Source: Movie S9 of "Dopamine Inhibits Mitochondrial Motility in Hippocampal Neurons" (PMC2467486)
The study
The authors culture hippocampal neurons from embryonic day 18 rats, label their mitochondria with a fluorescent protein, film them live in axons, and test how dopamine and drugs acting on its D1 and D2 receptors affect mitochondrial movement.

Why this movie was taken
It is the untreated, before-drug half of a paired recording; the same culture was later given SKF38393 (33 µM), a D1 receptor agonist. No drug is present here. Mitochondria carry MitoEYFP, delivered by lentivirus (green). Single panel, widefield fluorescence, 63x oil objective, neurons 17–21 days in culture, 37°C. The stated method is one frame every 30 s for two hours, which fits the 240 frames. No clock or scale bar is visible in the two frames seen; the paper gives 0.10235 µm per pixel at 63x, but the movie may have been resized. Two blue lines are drawn on the image; the paper does not explain them, but they probably mark the axon segment analysed.

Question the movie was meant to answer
Without added drug, how do the labelled mitochondria behave over two hours: do they move, how far, and in which direction?

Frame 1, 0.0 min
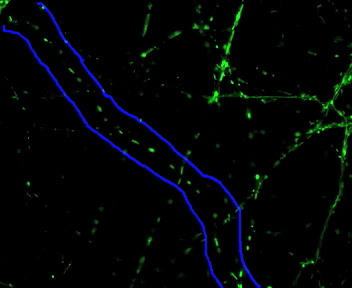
Axonal mitochondria are caught here at a single instant, so their distribution can be read but not yet their movement. MitoEYFP marks only the mitochondria of transduced neurons; the axon's membrane and microtubules are unseen, and the axon's path has to be inferred from how its mitochondria line up. Between the drawn lines, short rods and dots sit end to end with long gaps, as is typical of axons. At the paper's full-size scale most would be only 0.3–0.9 µm long, so this small-format movie was probably shrunk; if it shows a whole camera field they are about 1–3.5 µm. Later distances are given as ranges between these two scales. Elsewhere, crowded, overlapping mitochondria almost fill thicker, branching processes, probably dendrites.

From other work, kinesin-1 carries axonal mitochondria outward along microtubules and dynein carries them back, both linked through Miro and TRAK adaptors (PMC10011603). Many mitochondria in mature axons stay docked, partly through syntaphilin (PMC4930613), supplying ATP and buffering calcium near synapses. Receptor signalling can shift the balance between docking and transport, so this drug-free recording sets the baseline against which D1 activation will be judged.

The separate, unswollen mitochondria suggest a healthy axon. Their spacing leaves room to follow individuals, but a parked mitochondrion and a travelling one look alike here. With no clearly identifiable parent cell body, outward and inward travel cannot yet be assigned.

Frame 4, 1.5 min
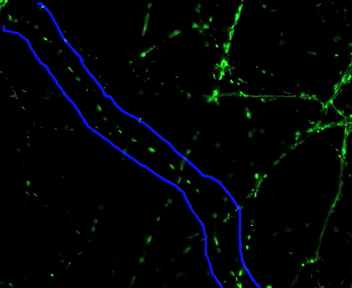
Most mitochondria in the outlined axon are holding position, but one is already in transit. A small mitochondrion first lengthens a resident midway along the axon, then lies just before the brightest resident, stands alone in the gap beyond it at 1.0 min and overlaps the next resident by 1.5 min. That is roughly 5–19 µm in 90 s, toward the segment's lower end, and it suggests motors pulling along microtubules past docked organelles. The residents keep their order and spacing; the small displacement shared by much of the field is stage or sample drift, not transport. Docking is a likely cause of their stillness, but a pause between runs would look the same in so short a time.

Transport is active elsewhere too. In a faint neurite on the side away from the bright dendrites, a thin rod advances along its path by roughly 2–6 µm. Nearer the axon, an elongated mitochondrial body becomes a shorter piece and a separate rod farther along by the next frame; two overlapping mitochondria parting, or fission followed by transport, could explain this.

Another rod, in a process crossing the axon, shifts slightly, so the outlined area may contain more than one neurite. Without cell bodies, outward and inward remain unassigned.

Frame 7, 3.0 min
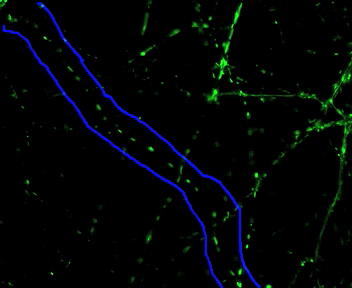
Long-distance transport is running both in a sparse neurite next to the outlined axon and inside the axon itself. In the axon, the small mover leaves the resident it overlapped at 1.5 min, shows beyond the parked pair past the crossing process at 2.5 min and nears the next resident by 3.0 min, always toward the lower end, while the residents stay in order.

In the neighbour, a mitochondrion slides out from a bright body near the thick dendrite-like process, overlaps a stationary one farther along, and by 3.0 min lies beyond it. It covers roughly 4–16 µm in 90 s, about 0.05–0.2 µm/s on average and fastest in the last step. Continuous one-way movement past a parked organelle points to motor-driven transport, and suggests that docking is controlled mitochondrion by mitochondrion.

A small dot also appears on the opposite side of the bright body at 2.0 min and barely advances afterward. The bright body, smaller once they separate, was probably several overlapping mitochondria, though fission is possible.

Where another process crosses the axon, a rod creeps slightly toward its neighbour; it probably does not belong to the outlined axon. Outward and inward still cannot be assigned.

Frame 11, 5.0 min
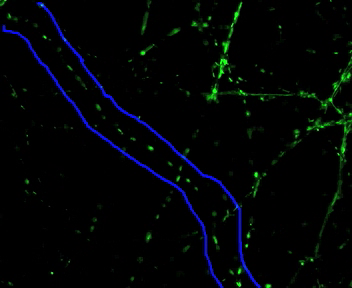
The neighbouring neurite keeps moving mitochondria, and this looks like repeated traffic on one route. By 3.5 min the earlier traveller nears the bright mitochondrion at the next bend; at 4.5 min a spot of similar size lies alone beyond that cluster, and by 5.0 min a parked organelle farther on is brighter. It therefore probably passed through without stopping for long. Behind it, a small dot leaves the bright body in the same direction and more slowly. This supports the idea that the bright body held several overlapping mitochondria.

The outlined axon's residents remain parked, but a second traveller has entered. A streak about as long as a resident appears beside successive mitochondria near the upper end at 4.0, 4.5 and 5.0 min, each time farther down, which shows a mover sliding past them rather than residents stretching. The first, smaller mover is last seen near the lower end by 4.0 min.

In the process crossing the axon, the rod is still continuous at 4.5 min but becomes two compact spots at 5.0 min. Fission is possible, but the rod shortening or sliding onto its neighbour would look similar; only continued separation would favour division.

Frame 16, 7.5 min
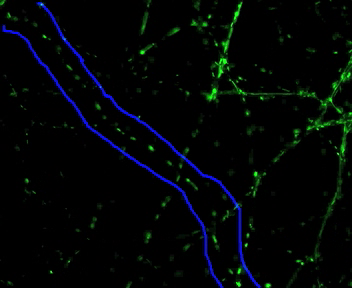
The outlined axon is carrying at least one mitochondrion over a long distance while its neighbours stay parked. The streak seen near the upper end at 5.0 min is this mover: it appears in every frame beside the next parked mitochondrion down the axon, reaching a pair beyond the middle by 7.5 min, where it bridges the gap. It covers roughly 15–60 µm in 150 s, about 0.1–0.4 µm/s depending on how far the image was shrunk. That speed fits microtubule motors and is faster than the neighbouring neurite's traveller. The overlaps look like passing rather than fusion, because the parked organelles regain their shape behind it.

From the bright dendrite, a thin mitochondrial strand slides out at 6.5 min and by 7.0 min reaches the horizontal process. It is trailing away from the dendrite at its near end, so one long mitochondrion on the move explains it better than several lining up.

In the crossing process, the two pieces are still apart, but this does not prove fission. Outward and inward remain unassigned.

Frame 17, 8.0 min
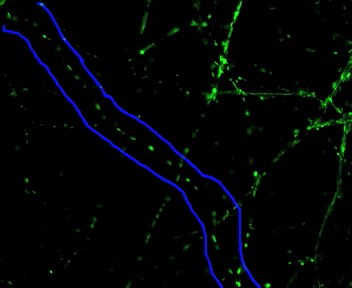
The outlined axon's traveller has moved on, and the pair it was bridging is again two separate short mitochondria at their old positions. This supports passing rather than fusion, since a fused pair would have stayed joined. The mover now lies farther down the axon, just past a short mitochondrion beyond the next bend, as a faint extension of it. That step is roughly 5–18 µm in 30 s, about 0.15–0.6 µm/s, so motors probably carried it past the parked pair without a long pause. It continues the run of the previous frames, which makes the identity likely though not certain.

The axon's other mitochondria keep their order and spacing, so docking and transport still coexist in the same segment. Near the bright dendrite, the thin strand's trailing end has drawn slightly farther from the dendrite, so it is still sliding rather than settled. In the crossing process, a small mitochondrion now sits just off the bright body, probably a departure.

In a process beside the axon, blurred mitochondria now resolve into a row of small dots; sharper image detail could explain this, so it is not evidence of fission.

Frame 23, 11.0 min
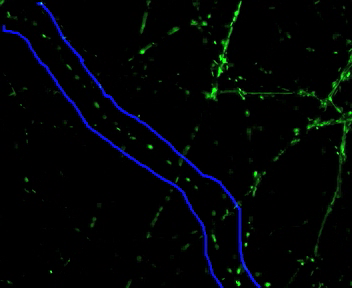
Near the bright dendrite, the thin mitochondrial strand creeps lengthwise across the horizontal process. Its trailing end draws in until roughly 9.5 min, then slows, while its leading end comes to extend past the process. Retreat at one end with gain at the other favours sliding over simple shortening. At about 0.01–0.03 µm/s this is far slower than the axonal traveller; frequent pauses, opposing motors or drag from crowded neighbours are possible causes.

The crossing process is active too: a mitochondrion leaves the bright body and advances in every frame to the first parked spots by 11.0 min, roughly 3–12 µm in three minutes, carrying material away from the dendrite-like process.

In the outlined axon, the traveller overlaps the resident pair nearer the lower end at 8.5 min and the last residents at 9.0 min, then is gone, so it probably ran through the whole segment in about five minutes. The residents keep their order and spacing, now over 11 minutes, so docking is a better explanation than brief pausing. No new long run is evident there, suggesting that in this untreated axon transport comes as single runs past a largely fixed population.

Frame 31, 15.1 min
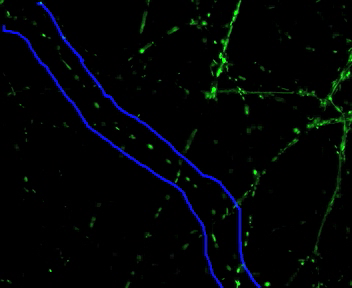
Transport resumes in the neurite leading away from the bright dendrite-like processes. A mitochondrion emerges as a streak beside a parked one at 13.1 min, hardly advances by 13.6 min, then lies roughly 4–15 µm farther along at 14.6 min. That short hold followed by a run of about 0.06–0.25 µm/s fits brief pausing between motor-driven runs. By 15.1 min it lies past the bend, near the outlined axon, having covered a similar distance again in 30 s. The mitochondria it passed regain their earlier shapes, again favouring passing over fusion.

In the outlined axon most mitochondria still hold their places, supporting stable docking. Near the upper end, a faint streak at 14.1 min, a brighter resident at 14.6 min and a longer, thinner streak farther down at 15.1 min form one sequence, so another traveller is probably entering.

The crossing process carries traffic in both directions: a dot runs out beyond the axon's far side between 13.1 and 15.1 min, while another slips back across the axon's far edge toward the dendrite-like process at about 12.5–14 min. Arriving movers are therefore the likely reason its separate spots become a long rod. Outward and inward remain unassigned.

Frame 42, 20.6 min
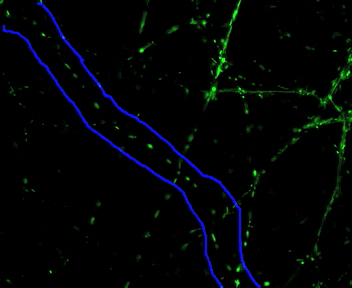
The outlined axon carries another mitochondrion through most of its length while its residents keep their order and spacing. The streak seen near the upper end at 15.1 min is the mover: it stands alone as a faint dot in the upper-middle gap at 16.6 min, lengthens a resident midway at 17.6 min, overlaps residents around the crossing process at 18.1–18.6 min and passes the bend by 19.6 min. It covers roughly 23–90 µm in 4.5 min, about 0.09–0.35 µm/s, toward the same lower end as the earlier travellers. Its faintness makes single sightings weak, but their steady order favours one organelle, and the residents regain their shapes behind it.

The curved neurite's traveller does not stop near the outlined axon. It lies between the lines by about 16.6 min and beyond the far line by about 18.5 min, which shows that a second neurite crosses there.

In the crossing process, the long rod persists for several minutes, then by 20.6 min is again separate spots. This repeated joining and parting favours overlap over lasting fusion or fission. At the same time, a faint strand extends from the bright dendrite-like process toward that line of spots, probably a mitochondrion entering, though one frame cannot show its direction.

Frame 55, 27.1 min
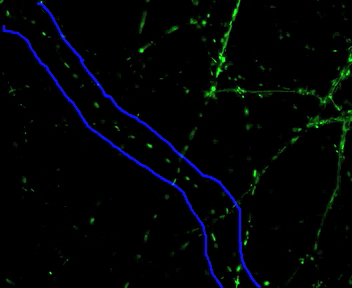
The crossing process is carrying mitochondria away from the bright dendrite-like process and across the outlined axon. The faint strand seen at 20.6 min is gone from its site a minute later, when the first mitochondria in the crossing process look longer. A streak then spans the far edge of the outlined area at 22.6 min, and another lies well beyond it at 24.1 min. If these are one organelle, it covered roughly 17–70 µm at about 0.08–0.3 µm/s. That speed fits motor transport past parked mitochondria, although the gaps between sightings leave identity uncertain. It also explains many of the crossing process's changing rods and spots as passing traffic rather than fission. A second, slower departure probably follows: a stub beneath the bright body at 26.1 min gives way by 27.1 min to a separate dot farther along the same path.

In the neurite below the horizontal process, a mitochondrion travels the opposite way, toward that process. It steps past the bright cluster at the bend and joins the second parked mitochondrion by 24.1 min, roughly 9–34 µm in 3.5 min. That route carried outbound traffic earlier, so both directions share it.

The outlined axon's own mitochondria keep their order and spacing, now over 27 minutes, so its docking is unaffected by traffic nearby.

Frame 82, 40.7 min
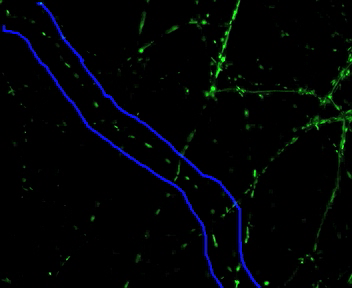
In the outlined axon a mitochondrion now moves the other way, toward the upper end. A faint dot leaves the resident beyond the bend at about 33 min, crosses the empty gap in short steps, overlaps the parked pair and by 35.6 min extends the brightest resident midway. That is roughly 9–35 µm at up to about 0.05–0.2 µm/s, so this axon supports both directions although earlier runs went down it. The residents keep their order and spacing over 40 minutes, strengthening stable docking over long pauses. Near the lower end, a pair of short mitochondria now reads as one longer rod; one sliding against the other would explain it, and fusion is possible.

The crossing process also carries an inbound mover. From about 32.5 to 37 min a spot advances from well beyond the axon back to its far edge, roughly 8–30 µm toward the dendrite-like process. Its arrival probably accounts for the short rod at 38.2 min, and the longer one by 40.7 min.

In the curved neurite, a strand that had joined up by 29 min gives way from about 32 min to a row of small mitochondria. The same stretch was already a row of spots before 20 min, so temporary alignment explains this better than fission.

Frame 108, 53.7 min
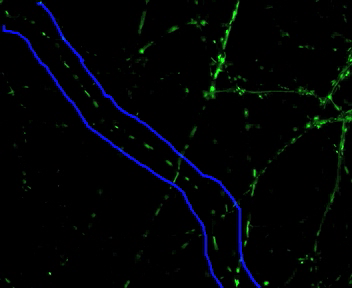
The outlined axon carries at least three mitochondria down through its docked population. A faint one enters by 42.2 min and reaches the middle by 44.7 min. A small dot enters at about 46 min, appears in nearly every frame beside or between residents, and is past the middle by 51.7 min. A thin rod follows from about 51.2 min and at 53.7 min occupies a formerly empty gap in the upper half; it has covered roughly 12–46 µm in 2.5 min, about 0.08–0.3 µm/s, toward the lower end. Successive positions give the direction, and differing speeds on one track suggest each organelle carries its own motors. The residents keep their order, extending stable docking to nearly 54 minutes. The longer rod near the lower end also persists; lasting apposition or fusion remains possible.

Beneath the horizontal process, two parked mitochondria are bridged at 49.2 min by a mover that slides away from the process between about 47 and 52 min, past the bright cluster at the bend. By 53.7 min another approaches that cluster from the far side, so traffic there runs both ways.

The curved neurite's row of small mitochondria stays separated, though their earlier joining and parting still argues against simple fission.

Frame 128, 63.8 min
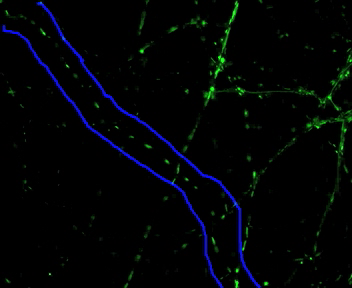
The outlined axon's traveller completes its run without disturbing the docked population. The thin rod of 53.7 min passes the middle at 54.7 min, lies against the parked pair past the crossing process for about a minute, then continues to the lower end by 58.7 min. The pair is short and separate again behind it, so this was a pause alongside docked organelles, not fusion. A slower mover stays just before that pair and by 63.8 min has moved back up the axon, so direction can reverse. At about 60.5 min a new mitochondrion enters at the upper end and reaches the first bright resident by 63.3 min. Near the lower end, the longer rod begins to separate into two; this favours close apposition over lasting fusion, though fusion followed by fission would look the same. Docking now spans about 64 minutes.

Beneath the horizontal process, traffic is two-way. Movers travel toward that process at about 54.7–56.7 and 58–60.3 min, so the faint strand at 60.3 min is an arrival. Another then leaves: it bridges the parked pair at about 62.3 min and by 63.8 min overlies a previously faint spot farther along, roughly 6–23 µm in two minutes.

At 63.8 min, a streak also extends from the bright dendrite-like body into the crossing process, perhaps another departure.

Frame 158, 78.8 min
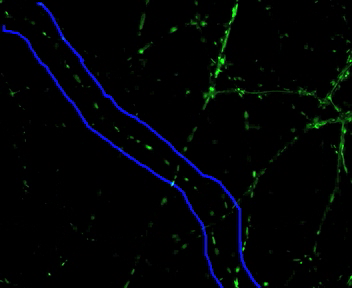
Traffic through the outlined axon's docked population is at its heaviest yet. The mover that turned back joins the brightest resident midway by 65.3 min, and the one that entered at the upper end stops beside a resident in the upper half at the same time, turning it into a longer shape that persists. From 67.2 to 71.8 min another crosses almost the whole segment toward the lower end, roughly 32–125 µm at about 0.12–0.45 µm/s. Several more follow between about 72 and 79 min. One explains the stretched pair at 76.3 min: a streak lies before the crossing process at 75.3–75.8 min, overlaps the pair, fills the gap beyond it at 76.8 min and nears the lower end by 77.8 min. By 78.8 min the pair is short and separate, so brief overlap fits and lasting fusion does not. Some travellers therefore run through while others join the parked population, as expected if docking is decided organelle by organelle. Most residents keep their order, extending stable docking to nearly 79 minutes.

In the crossing process, the rod at the axon's far edge gives way by 71.3 min to a compact spot that stays, so a mitochondrion has probably paused or docked there.

Farther down, thin mitochondria line up across the outlined axon along the path of the curved neurite, so not every organelle between the lines belongs to the axon.

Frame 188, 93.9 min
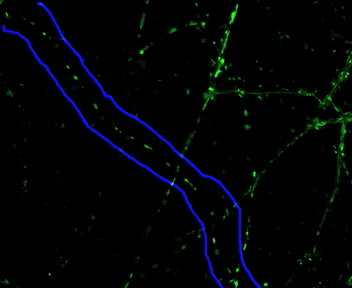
The outlined axon keeps carrying movers past its docked mitochondria, all clearly followed ones toward the lower end. From 82.3 to 88.9 min a bright short rod runs the whole segment, seen in every frame, roughly 35–140 µm at about 0.09–0.35 µm/s. Another enters at 89.9 min, makes a resident near the upper end look longer at 91.4 min, and by 93.9 min a mitochondrion lies between the parked pair past the crossing process, nearly bridging it. The frames between show the mover at successive residents, so one organelle probably caused both changes, covering roughly 18–70 µm at about 0.12–0.45 µm/s. Most residents keep their order, so stable docking now spans nearly 94 minutes.

The crossing process carries traffic in both directions. Between about 88.4 and 91.4 min a mitochondrion comes back from beyond the axon to its far edge, where it forms the rod seen at 91.4 min; within the next minute and a half a streak moves outward along the same stretch. Whether this is the same organelle turning round or a second one is unclear.

In the curved neurite, a thin strand fills the gap beside the dendrite-like process only at 93.9 min. A mitochondrion entering or leaving is likely, but one frame gives no direction.

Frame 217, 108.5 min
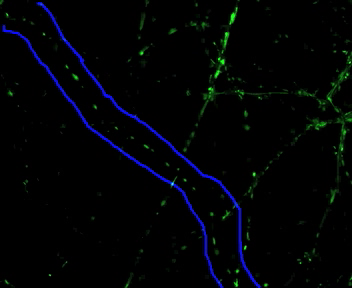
The curved neurite carries one of the clearest runs. At 101.4 min elongated mitochondria appear partway along it, and at 103.4 min a bright rod lies aligned with its path. The rod then advances in nearly every frame, overlapping the bright cluster at the bend around 105.4–105.9 min, and by 108.5 min lies where this neurite crosses the outlined axon. It averages roughly 0.03–0.13 µm/s away from the dendrite-like process.

The outlined axon is active as well. The mitochondrion lying between the parked pair past the crossing process stays there as a distinct third organelle for about nine minutes, then from 103.4 min slips past the second member and creeps on down the axon. A traveller can thus stop among residents and restart, and the pair's apparent bridging was never fusion. From 105.4 min a large streak enters at the upper end and passes several residents by 108.5 min, heading the same way. The residents mostly keep their order, extending stable docking to over 108 minutes.

In the horizontal process, the long mitochondrial strand stops short of the far cluster by 105.9 min and remains so. Slow sliding or shortening could explain this. A thin rod also sits at the axon's far edge in the crossing process, suggesting continued traffic there, direction unresolved.

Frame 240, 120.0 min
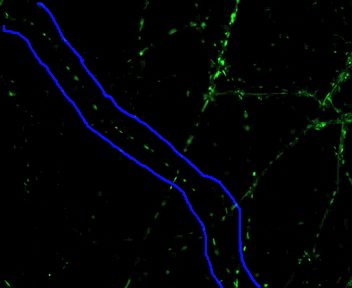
By two hours the untreated outlined axon is still mostly docked: nearly all its residents keep their order and spacing while movers use the same track. The large streak that entered before 108.5 min slows in the middle at about 109.5–111 min, runs on past the crossing process, accounting for the elongation at 112.5 min, and reaches the lower residents by 114 min. A slower mover creeps through the lower part, and a small dot enters at about 113.5 min and stops midway by 118 min. All head toward the lower end.

In the curved neurite, the mitochondrion lying inside the outline at 108.5 min advances to near the far edge by about 112.5–113 min, then turns round and retraces roughly 4–15 µm by 119.5 min. Reversal on one track suggests a switch between opposing motors, which this movie cannot identify. Its path supports a second neurite crossing there.

Another run heads toward the dendrite-like junction. A faint rod beneath the lower dendrite-like cluster at 110.5 min meets that cluster at 112.5 min and lies beyond it at 114.5 min, averaging about 0.02–0.09 µm/s if these are one organelle, then nearly stops, drawing closer to the junction by 120 min. Motor transport followed by capture or stalling is likely; its neurite is unseen. Outward and inward remain unassigned.

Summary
The mitochondria of the outlined untreated axon form two populations: a docked majority and a steady trickle of motor-driven travellers. From other work, kinesin and dynein move axonal mitochondria along microtubules, while anchors such as syntaphilin hold many in place (PMC4930613). Most residents here kept their order and spacing for two hours, which fits anchoring, though neither motors nor anchors were imaged.

About a dozen travellers can be followed down the outlined axon, including runs at 0–4, 4–9, 14–20, 46–52, 51–59, 67–72, 82–89, 90–94 and 105–115 min. Residents regained their shapes afterward, favouring passing over fusion. Some travellers paused beside residents for minutes, and at least one stop lasted about nine minutes before it moved on.

Neighbouring neurites were busy in both directions. The neurite below the horizontal process and the process crossing the axon each carried movers toward and away from the dendrite-like processes, and a mitochondrion in the curved neurite ran outward at 103–113 min and then turned back. Near the bright dendrite, a strand slid slowly at 6.5–11 min. The dimming of about a third by 120 min probably includes photobleaching.

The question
Without drug, most mitochondria in the outlined axon stay put, as the frames at 0, 20.6, 63.8 and 120 min show. A minority run long distances, several through nearly the whole segment. Typical average speeds are 0.05–0.12 µm/s at the paper's full-size scale, or about 0.2–0.45 µm/s if a whole camera field was shrunk to this small format. The second is nearer the 0.6 µm/s reported for rat hippocampal axons (PMC3407799), so shrinking is likely.

Direction in this axon is strongly one-sided: nearly all clear runs go toward the segment's lower end, with two clear exceptions, at 33–36 and 61–65 min. Without identified cell bodies, anterograde and retrograde cannot be assigned. Frames 30 s apart can miss or merge fast movers, so the count is a minimum. Drug effects cannot be judged here.

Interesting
First, travellers pass docked mitochondria without visibly displacing them, and some stop among them and restart, so docking may be set organelle by organelle. I am confident of the passing, less of its control. Photoactivating single mitochondria would confirm identity and exclude brief fusion; syntaphilin knockdown would test anchoring.

Second, the outlined axon's traffic is nearly one-way, whereas adjoining neurites carry both directions. In younger rat hippocampal cultures, equal numbers moved each way (PMC3407799), so this bias may be a property of this axon at this time, perhaps a growing demand beyond the field. Confidence is high for the bias, low for its cause. Ankyrin-G and MAP2 staining would show which end faces the cell body.

Third, a long mitochondrial strand in the neurite below the dendrite-like junction, continuous at 0 min, reads as separate pieces by 63.8 and 120 min. Fission, perhaps from light stress, or separation of overlapping organelles could explain this; bleaching and focus could exaggerate it. Confidence is low. Reduced-exposure controls, TMRM to report membrane potential and dominant-negative Drp1 would help.

